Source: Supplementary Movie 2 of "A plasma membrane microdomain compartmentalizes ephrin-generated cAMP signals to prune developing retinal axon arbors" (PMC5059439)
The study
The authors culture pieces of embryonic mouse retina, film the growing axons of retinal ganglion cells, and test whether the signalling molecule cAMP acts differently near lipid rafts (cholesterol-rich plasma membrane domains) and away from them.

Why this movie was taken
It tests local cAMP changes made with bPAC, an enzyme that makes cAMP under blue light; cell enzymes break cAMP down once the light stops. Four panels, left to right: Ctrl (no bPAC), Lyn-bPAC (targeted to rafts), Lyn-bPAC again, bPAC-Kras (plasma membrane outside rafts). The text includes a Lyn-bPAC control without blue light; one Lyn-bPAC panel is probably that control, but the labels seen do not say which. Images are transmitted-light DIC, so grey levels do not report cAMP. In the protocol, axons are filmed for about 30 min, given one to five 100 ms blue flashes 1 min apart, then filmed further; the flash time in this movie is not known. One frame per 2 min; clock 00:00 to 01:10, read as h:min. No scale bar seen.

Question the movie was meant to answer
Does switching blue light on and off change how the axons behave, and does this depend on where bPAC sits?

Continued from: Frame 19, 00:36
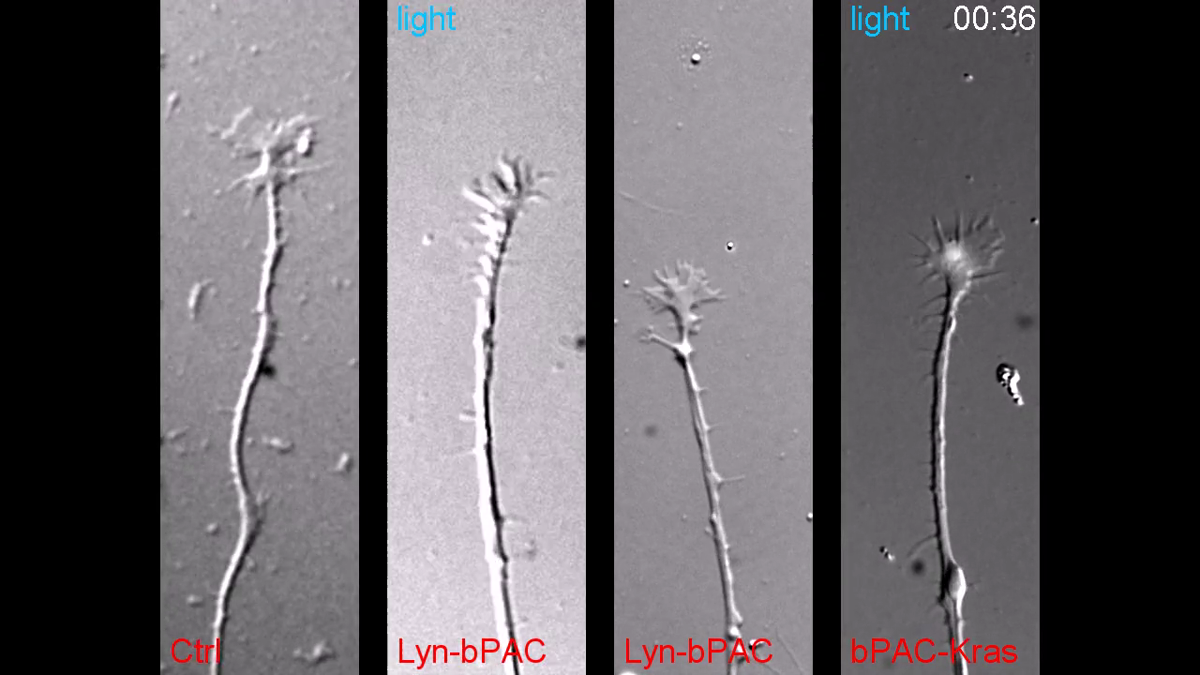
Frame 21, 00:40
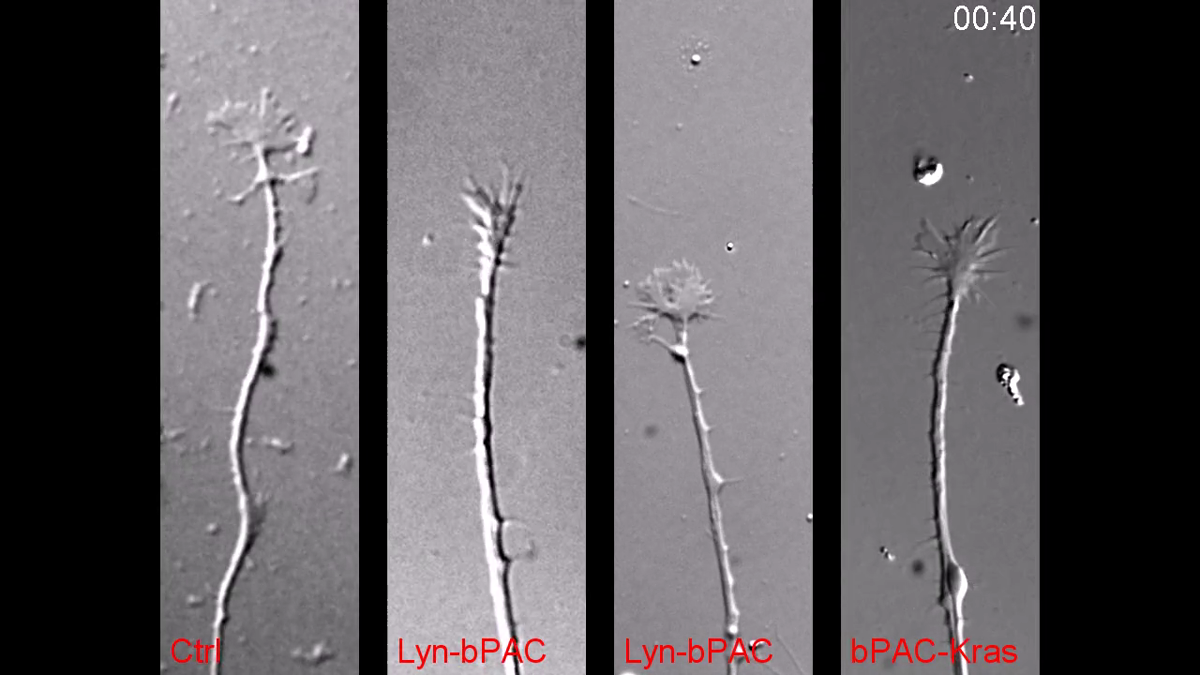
With the light labels gone by 00:38, bPAC should be shutting off, yet the first Lyn-bPAC cone has not recovered its spread shape. In retinal growth cones given similar pulses, cAMP rose briefly and then fell below its resting level [PMC10300027], so the low after the light may matter as much as the rise. The cone first shrinks further, losing fingers along one flank, then by 00:40 sends out thinner, longer filopodia from a narrow, veil-less tip. Its front slips back slightly and its distal shaft straightens, probably because adhesions holding the bent tip have let go. Filopodia can still form, so this is partial collapse, perhaps with early recovery, and the axon itself has barely retracted.

The bPAC-Kras cone opens into a forked, webbed fan without collapsing. The bright body leaves it and drifts ahead, confirming debris. Its front and neck barely advance, and the unlit Lyn-bPAC cone also fills its fan with little forward gain, so a brief stall alone is not raft-specific; sustained narrowing is the better distinction. The bPAC-free control spreads and advances, leaving stout processes at its base.

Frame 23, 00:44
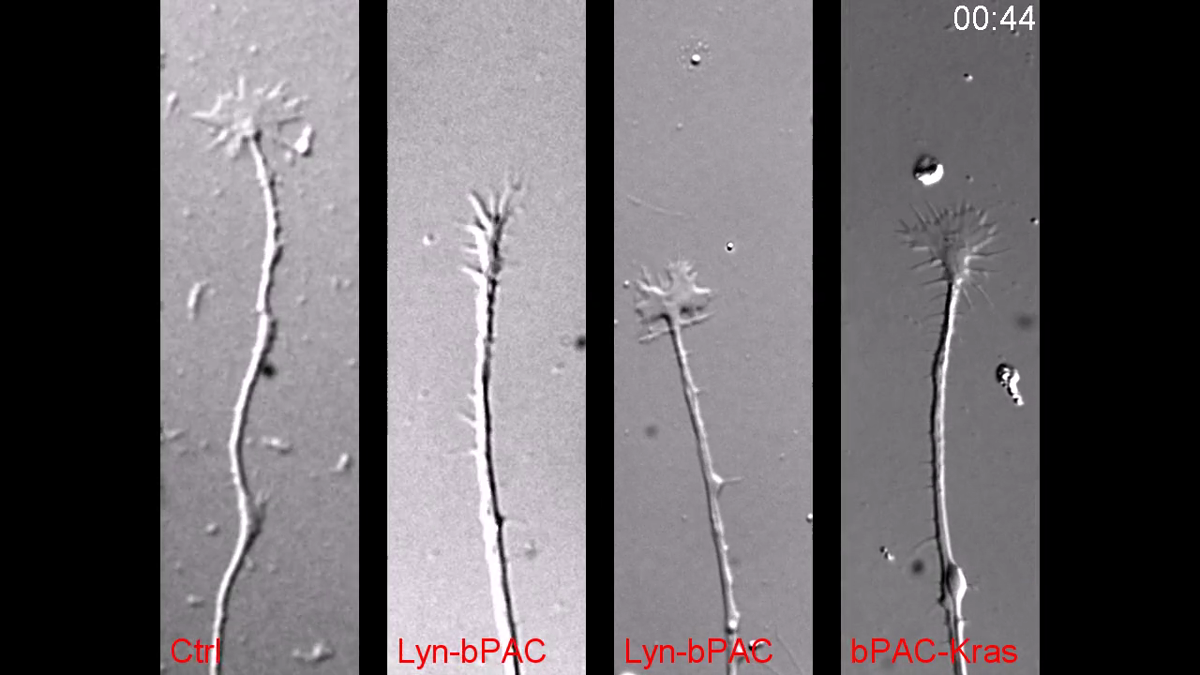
The first Lyn-bPAC axon remains partly collapsed about six minutes after the light label disappeared, so the effect probably outlasts bPAC activity. Its tip still makes filopodia, including a long side finger that extends by 00:42 and shortens by 00:44, but no veil refills between them and the front slips back slightly again. New spikes also appear along the shaft well behind the tip. Filopodial assembly therefore continues, while veil formation or adhesion is probably still impaired. This weakens the hint of early recovery at 00:40, although the shaft itself has hardly shortened.

The bPAC-Kras cone, by contrast, refills its forked front into a broad, webbed fan as its front and neck advance, so its stall was temporary. The bPAC-free control also advances and loses its stout basal processes. The unlit Lyn-bPAC cone gains little at its front, but the swelling and side process at its neck resolve into a clean shaft, suggesting rear consolidation. Persistent veil loss remains confined to the lit raft-targeted axon.

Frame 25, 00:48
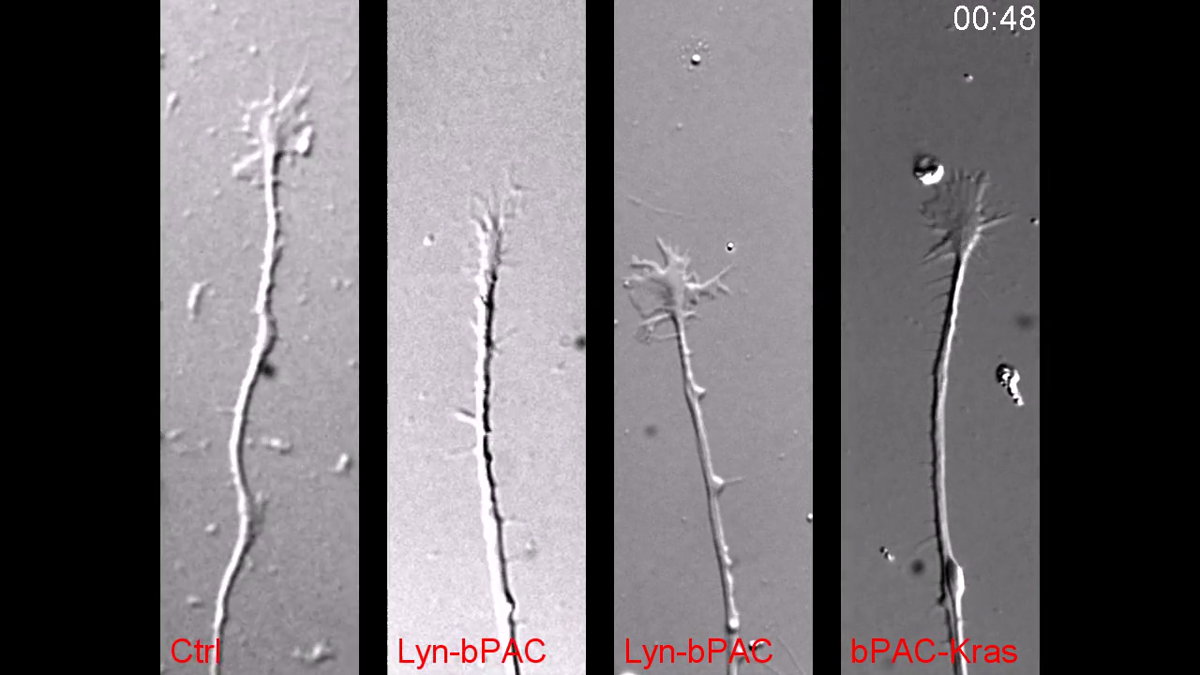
The first Lyn-bPAC axon remains partly collapsed about ten minutes after the light label disappeared, and its distal shaft is now remodelling too. The thick core ends well behind where it did at 00:44, leaving a faint, narrow brush whose front holds roughly the same position. Organelles and microtubules may be withdrawing from the tip, or the distal shaft may be flattening before it re-spreads; no broad veil has returned to support recovery. Spikes come and go along the shaft, including a stout one by 00:48, so actin protrusion persists away from the tip and is probably not globally blocked.

The bPAC-Kras axon advances at both front and neck while its broad fan narrows, so shaft is being added and narrowing here is not collapse. The bPAC-free control spreads at 00:46, then its shaft pushes into a narrower cone, with little further front gain. The unlit Lyn-bPAC cone pushes a lobe forward, then spreads sideways, gaining slightly. Sustained arrest still singles out the lit raft-targeted axon.

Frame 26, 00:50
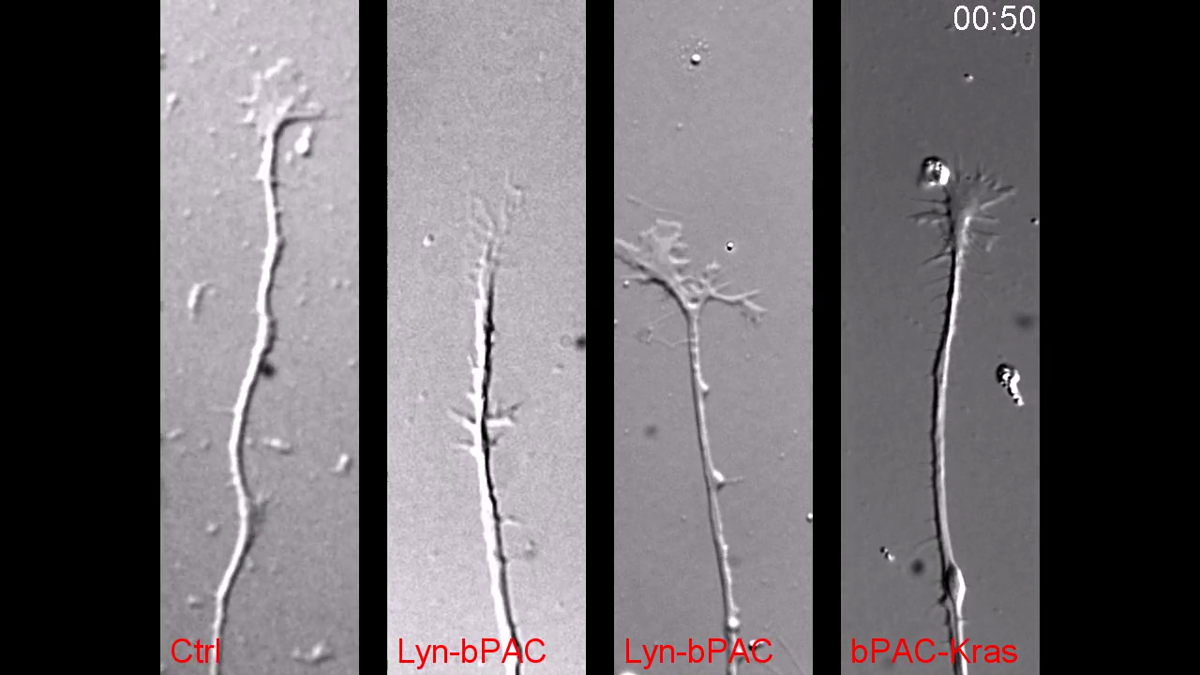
The first Lyn-bPAC axon is losing thick core from its tip while it sprouts along the shaft. The core now ends well behind where it did at 00:48, by about half the width of a spread growth cone, and the tip ahead of it fades to a sparse, veil-less brush that holds its position. Organelles and microtubules are therefore probably still withdrawing from a tip that stays attached, although flattening of the distal shaft remains possible. Where one stout spike stood at 00:48, a whorl of short, forked processes sprouts on both sides, probably from a local actin patch that could either retract or seed a branch. About twelve minutes after the light label disappeared, this axon can still build protrusions but does not turn them into advance.

The unlit Lyn-bPAC cone divides its veil into two opposing arms from a clean, slightly advanced neck, leaving thin filaments behind, probably as two regions of adhesion compete for traction. The control cone clears its basal fingers as its neck moves forward, and the bPAC-Kras cone trades veil for filopodia with little frontal gain. Both look like ordinary remodelling, so one interval's pause does not indicate collapse.

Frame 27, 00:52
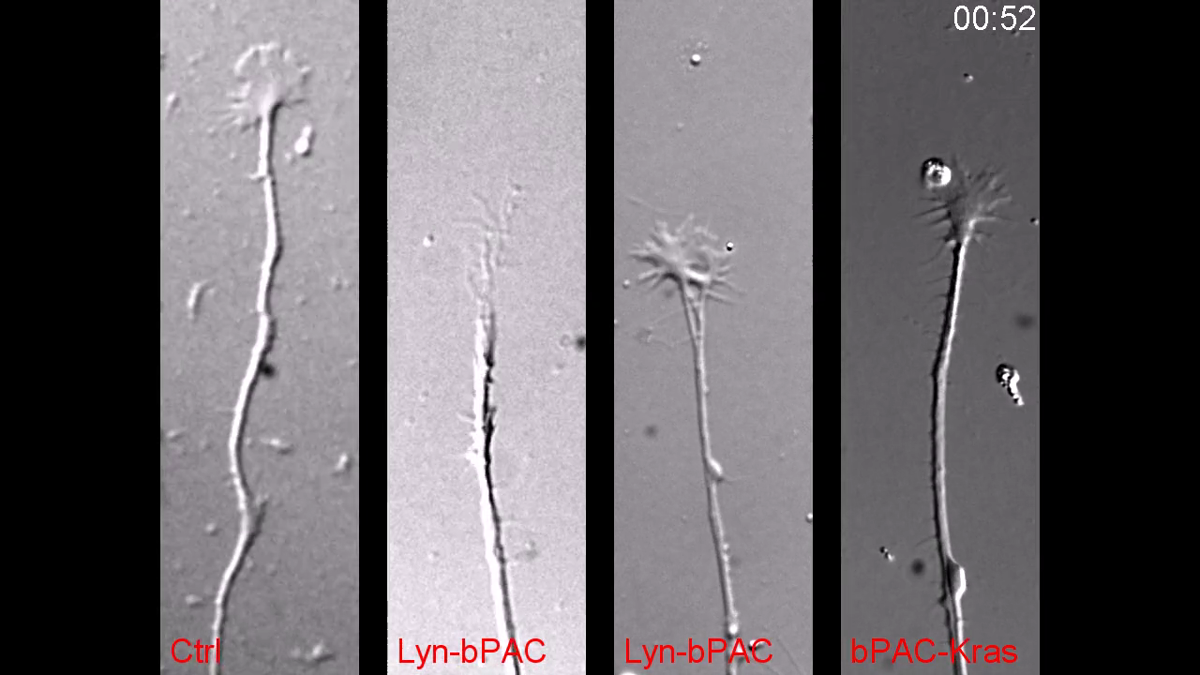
The first Lyn-bPAC axon keeps thinning from its tip backward: its thick core again ends well behind where it did two minutes earlier, leaving a faint, stringy distal stretch with long, thin filopodia whose front has barely moved. Organelles and microtubules are probably pulling back while the tip stays adherent, though flattening of the distal shaft would look similar. The loss has now run through two successive intervals, so it is a sustained change rather than another brief remodelling of the tip. The whorl on the shaft has mostly retracted to short spikes on one side, so that actin patch did not seed a branch. About fourteen minutes after the light label disappeared, no veil has returned.

The bPAC-free control turns its ragged cone into a rounded, webbed fan as front and neck advance. The unlit Lyn-bPAC cone draws its opposing arms into a compact, spiky fan on a forked neck, so neither arm won. The bPAC-Kras cone stays fanned and makes no clear gain. Loss of distal thickness therefore remains specific to the lit raft-targeted axon.

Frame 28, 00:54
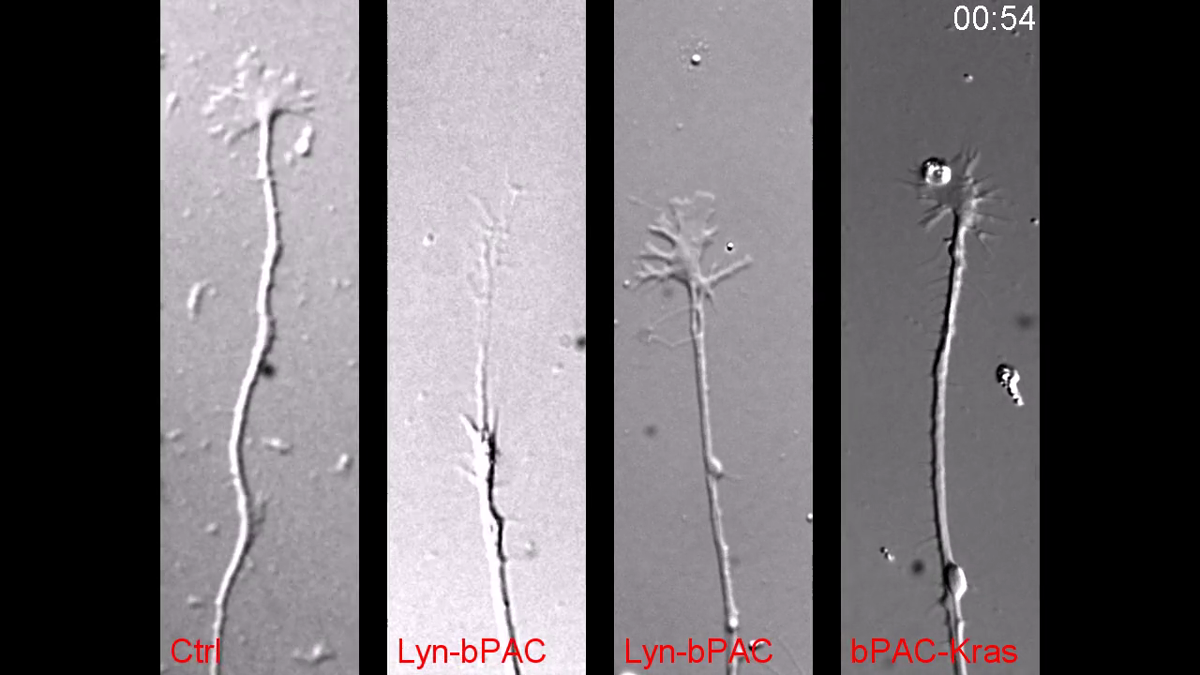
The first Lyn-bPAC axon is now retracting its shaft, with its tip left behind as a thin, still-attached strand. The thick core ends much further back than at 00:52, near the former whorl, where forked spikes point forward along the remnant. The core behind this end has become kinked, as if shortening against adhesions. The distal stretch stays narrow rather than spreading, so withdrawal of cytoplasm and microtubules, perhaps driven by actomyosin contraction, now looks more likely than flattening. My view that this was mainly partial collapse with little shaft loss no longer fits, about sixteen minutes after the light label disappeared.

The bPAC-Kras axon advances at front and neck although its veil gives way to filopodia. The unlit Lyn-bPAC cone extends its front, throws a stout arm to one side and narrows the gap in its forked neck, suggesting consolidation. The control cone swaps its webbed fan for a splay of fingers without net gain, but its shaft stays thick to the neck. Withdrawal remains confined to the lit raft-targeted axon.

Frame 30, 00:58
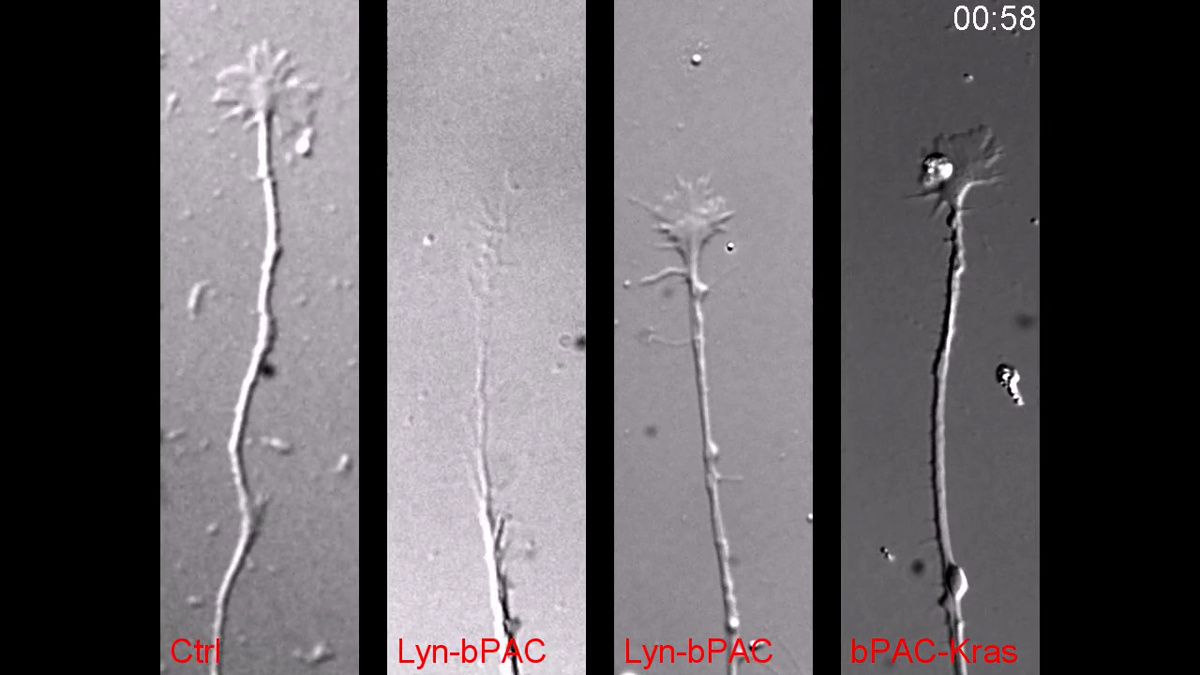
The first Lyn-bPAC axon continues to retract, about twenty minutes after the light label disappeared. Its thick core shortens in both two-minute steps, much less in the second, and carries its forward-pointing spikes back with it, so these now look like part of the collapsing shaft end rather than a separate site of branching. The distal strand lengthens and fades, yet its last filopodia hold almost the same position. The tip membrane is therefore probably still anchored while cytoplasm and microtubules drain backward, with actomyosin contraction a likely but unseen driver. The process has not reversed although light-driven cAMP synthesis should have stopped. A brief signal may have started a self-sustaining retraction, or cAMP may still be below rest, as reported after such pulses [PMC10300027]; nothing here separates the two.

The unlit Lyn-bPAC axon advances at front and neck; its stout arm shortens and its forked neck closes into one shaft, confirming consolidation. The bPAC-Kras axon also advances while veil refills between its filopodia. The bPAC-free control gathers its fingers into a webbed fan with little gain. None of these three loses shaft, so retraction remains confined to the lit raft-targeted axon.

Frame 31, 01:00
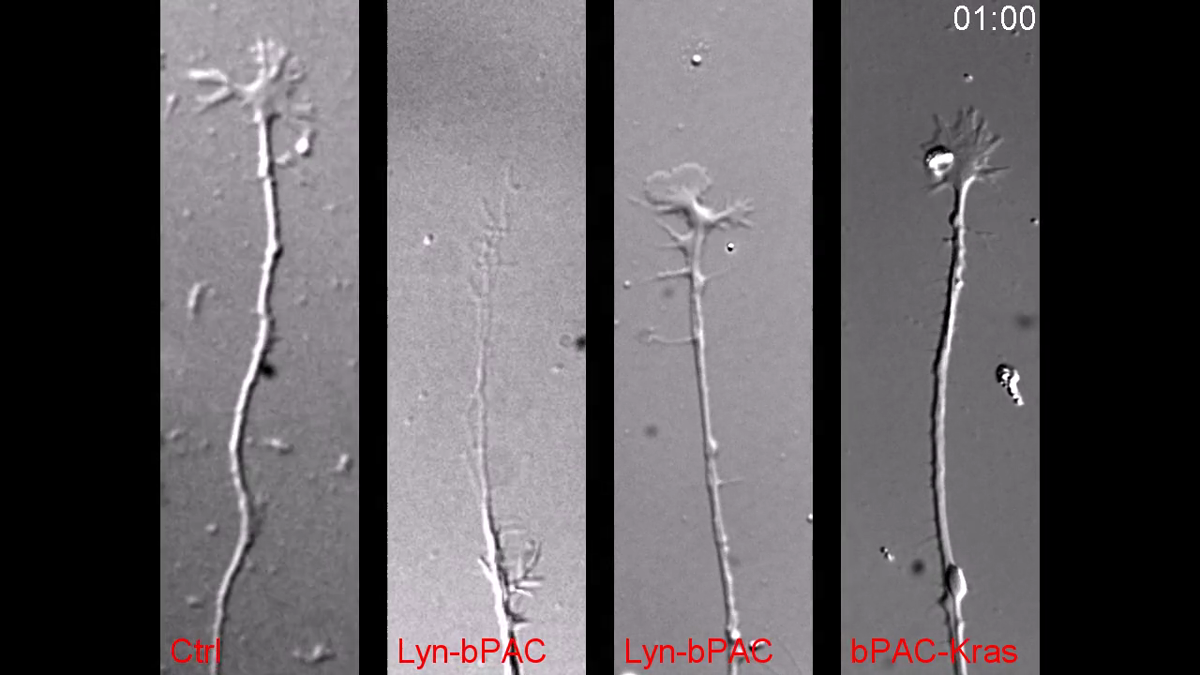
The first Lyn-bPAC axon keeps retracting, but more slowly, and the retreating end of its thick core is now an active site of protrusion. The core loses only a little length, while its bundled forward-pointing spikes splay into a tuft of forked processes and new spikes appear on the opposite flank. Cytoplasm and membrane drawn back from the tip may be collecting there and feeding local actin assembly, perhaps a first attempt at a new growth cone. No veil has formed, so regrowth is not established. The distal strand and its fine filopodia keep their positions without clear new growth, so the abandoned tip remains anchored and looks passive.

The unlit Lyn-bPAC axon advances, pushing out a thin rounded veil and a side arm as its shaft fills in behind. The bPAC-Kras axon also gains at front and neck, leaving fine filopodia on new shaft. The bPAC-free control pauses and throws fingers to one side, without losing shaft.

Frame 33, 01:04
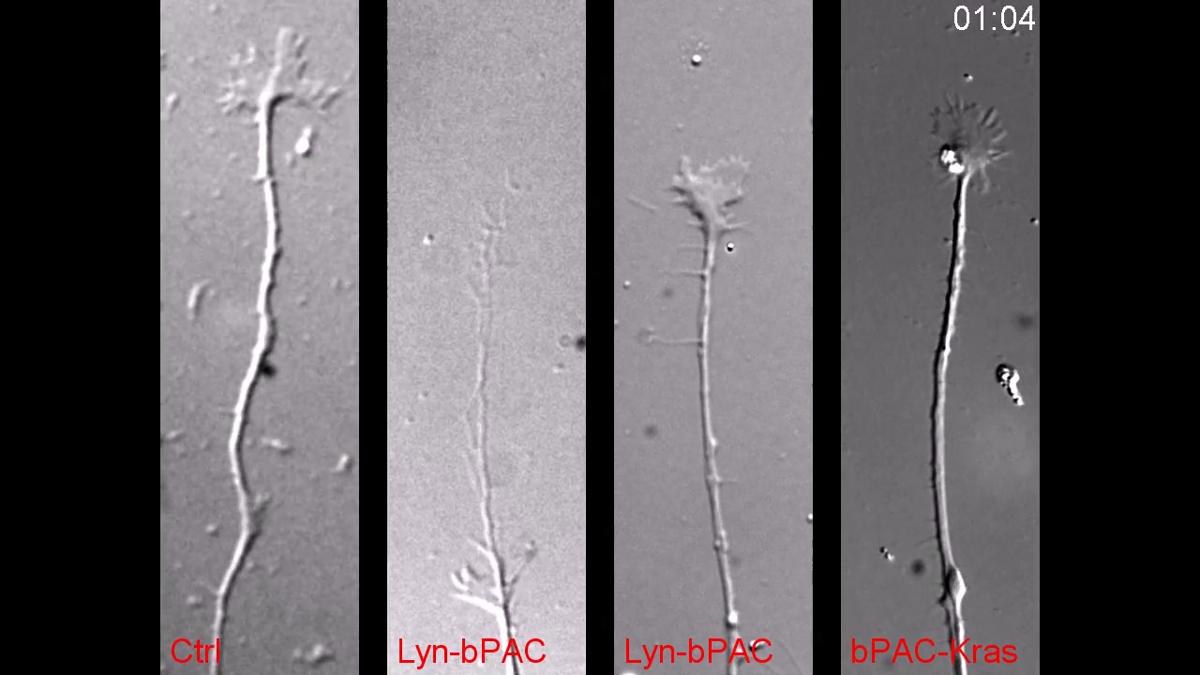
The first Lyn-bPAC axon is still losing thick shaft, slowly, about 26 minutes after the light label disappeared, and its retreating end keeps making protrusions without stabilising one. The forked tuft shrinks by 01:02 and leaves one thin process by 01:04, while a stouter, branched arm grows on the opposite flank. Actin assembly there has probably shifted to a new patch, so that tuft was not a lasting new growth cone, and the replacement arm points sideways and carries no broad veil. The distal strand grows fainter while its tip filopodia stay in place, consistent with continued drainage from an anchored remnant.

The bPAC-free control withdraws its one-sided fingers, spreads to both flanks and pushes a stout lobe forward as its neck advances, so its pause was temporary. The bPAC-Kras axon gains slightly at front and neck with a rounded, webbed fan. The unlit Lyn-bPAC cone draws its veil and arm into a compact fan, with little frontal gain and a re-broadened base as its shaft shifts sideways, probably through released adhesions. It pauses without losing shaft.

